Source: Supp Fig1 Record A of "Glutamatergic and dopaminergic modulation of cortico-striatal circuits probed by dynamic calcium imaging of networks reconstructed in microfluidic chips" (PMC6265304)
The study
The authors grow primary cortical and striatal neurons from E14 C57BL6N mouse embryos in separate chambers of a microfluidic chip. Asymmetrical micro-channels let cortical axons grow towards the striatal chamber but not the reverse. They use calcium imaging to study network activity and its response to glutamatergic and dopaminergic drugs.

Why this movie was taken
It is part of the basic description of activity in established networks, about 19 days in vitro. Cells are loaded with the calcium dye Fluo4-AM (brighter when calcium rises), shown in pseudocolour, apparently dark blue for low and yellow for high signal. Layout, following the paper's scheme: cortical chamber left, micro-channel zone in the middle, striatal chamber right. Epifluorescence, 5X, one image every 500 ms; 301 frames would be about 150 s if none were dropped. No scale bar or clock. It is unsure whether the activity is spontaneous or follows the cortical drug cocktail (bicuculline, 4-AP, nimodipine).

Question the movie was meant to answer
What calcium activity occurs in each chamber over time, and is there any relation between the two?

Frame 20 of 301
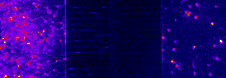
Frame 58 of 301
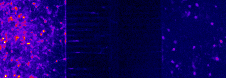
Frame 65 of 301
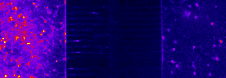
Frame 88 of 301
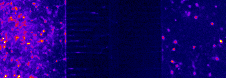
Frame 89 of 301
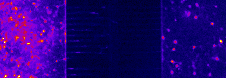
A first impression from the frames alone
Two striatal cells rise about 4.5 to 5.5 s after network burst onset, while neighbours peak or decay. Seen: the lower cell starts to brighten about 4.5 to 5 s after onset in five bursts (onsets 13, 65, 158, 231, 267), whether cortex is still firing or already quiet. The mid-height cell follows about 0.5 to 1 s later and is weaker after the last two bursts. Established: striatal mGluR5/IP3 pathways can give slow, store-based calcium rises in neurons and astrocytes. Inference: a delay locked to onset, not to burst end, points to a slow intracellular or glial process triggered by corticostriatal glutamate, more than to release from inhibition. A second, slow striatal readout of cortical bursts is not mentioned in the background.

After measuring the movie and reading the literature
Two striatal cells answer cortical bursts late
In a dish where cortical neurons drive striatal cells, 2 of 37 bright spots in the striatal chamber brighten about 4 to 6 seconds after each of five bursts begins, long after their neighbours, and they may be glial cells of the kind the authors filtered out, although their identity was not tested.

What caused the delay was not tested: this movie has no cell marker and no blocker, so neuron or glia, and any mGluR5 pathway, remain inference. The repeat test came out negative in the other movies, though under different conditions.

What is seen is clear. Most responding striatal cells brighten within a frame of each cortical burst. Under one rule, 2 of 37 spots rise later than early in 5 of 5 burst groups, and they are the two reported. The lower one reaches a quarter of its response 4.25-4.69 s after onset (SD 0.17 s); relative to burst end the same times scatter with SD 1.12 s. It survives without background subtraction, and quiet stretches give nothing comparable. The mid-height cell follows about a second later. It is firm after the two long groups, modest after the first burst, and depends on background subtraction after the last two. Its hinge-fit timing fits burst end slightly better than onset, so locking to onset rests on one cell.

Latency is not cleanly split into two classes. Three more spots are late in 3-4 of 5 bursts; one decays fast like a late-firing neuron, and another steps up only after the three longest bursts. Neither reported cell follows the re-bursts at 89, 176 and 184 as fast cells do. Amplitude is largest after groups with re-bursts but not strictly ordered by burst length.

My leading explanation, at about 55%, is delayed glial calcium. The recording followed the bicuculline/4-AP/nimodipine cocktail. Long seizure-like discharges evoke delayed astrocyte calcium while brief ones do not (PMC2854117), and astrocytes can lag stimuli by seconds (PMC7378834). The authors say they removed slow glial signals before analysis. Striatal neurons can also make slow mGluR5-dependent transients (PMC3893197), and late recruitment is possible, so neither is excluded. The cells' apparent size is below the authors' astrocyte cutoff, but six pixels cannot decide.

Across Records B, F, H and D, 0 of 77 spots were late in at least half of their bursts. Bursts there are mostly shorter and closer together, so this is a weak null. All four figures were opened; Fig. 2C shows some striatal peaks trailing cortex, uncommented, and none plots onset latency.

The observation is confirmed, strongly for one cell. The interpretation cannot be decided. What is new is a precise timing in this culture, a new case of a known kind.

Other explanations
1. Striatal neurons with a slow mGluR5/store response, about 18%. For: PMC3893197 finds such transients in putative striatal neurons as well as astrocytes. Against: no fast component remains after background subtraction (early change in the lower cell -0.9 to -6.0; the raw early rise of 0.2 to 7.1 matches the surrounding haze). LY341495 did not change frequency or synchrony, a weak test because slow cells may have been excluded.

2. Late-recruited neurons (slow ramp, polysynaptic drive), about 20%. For: (74,210) and (6,189) are late or ramping with fast decay, and Fig. 2C shows staggered striatal peaks, so latency here may be a continuum. Against, for the two reported cells: slow smooth rise and decay, no response to re-bursts.

3. Release from inhibition at burst end, about 4%. For: mid-cell hinge times fit burst end slightly better. Against: the lower cell starts before burst end after 65 and 158 and after it following 13 and 267.

4. Bleed-through, compression or display artefact, about 3%. Against: confined to the cell; the lower cell survives without subtraction. For: mid-cell rises after 231 and 267 depend on subtraction, and a global background step falls at frames 243-244.

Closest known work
Nearest: PMC2854117 (opened by passages). Same: delayed astrocyte calcium with long network discharges, including 4-AP models, absent after brief ones. Differs: entorhinal slices and isolated guinea pig brain, astrocytes identified. Left as new here: only the timing (about 4.5 s, SD 0.17 s, in one cell) in a striatal culture driven through axons, without cell identity.

PMC7378834 (opened by passages). Same: astrocyte calcium delayed by seconds after stimulus onset. Differs: in vivo somatosensory cortex.

PMC3893197 (opened by passages). Same: striatum, slow mGluR5/store calcium in astrocytes and putative neurons. Differs: spontaneous, persists in TTX, not burst-locked, 2 s sampling.

PMC9208011 (opened by passages): mixed cortical cultures; no latency in the passages returned.

PMC6444726 (abstract only): neuron-astrocyte imaging in a compartmentalised microfluidic device.

PMC6265304 (source, opened): slow glial signals removed before analysis.

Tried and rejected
Tests the claim needs that cannot be run on this movie: GFAP/NeuN identity; mGluR5, IP3 or store block; striatal GABA-A block. Not run: opening Records E, G and I (five-movie limit).
Run: neighbour bleed-through and background (three treatments), quiet windows and circular shift; onset versus end locking; duplicates and saturation; one common rule across all spots and four other movies, including Record D, which was missing from the first version; burst length and interval in the other movies.
Rejected: cell size as a neuron/glia test (six pixels). Hinge fits were unstable for fast and weak cells. Timings for (28,221), (58,217) and (0,183) after weak bursts are unreliable. A strict dependence of amplitude on burst length is not supported.

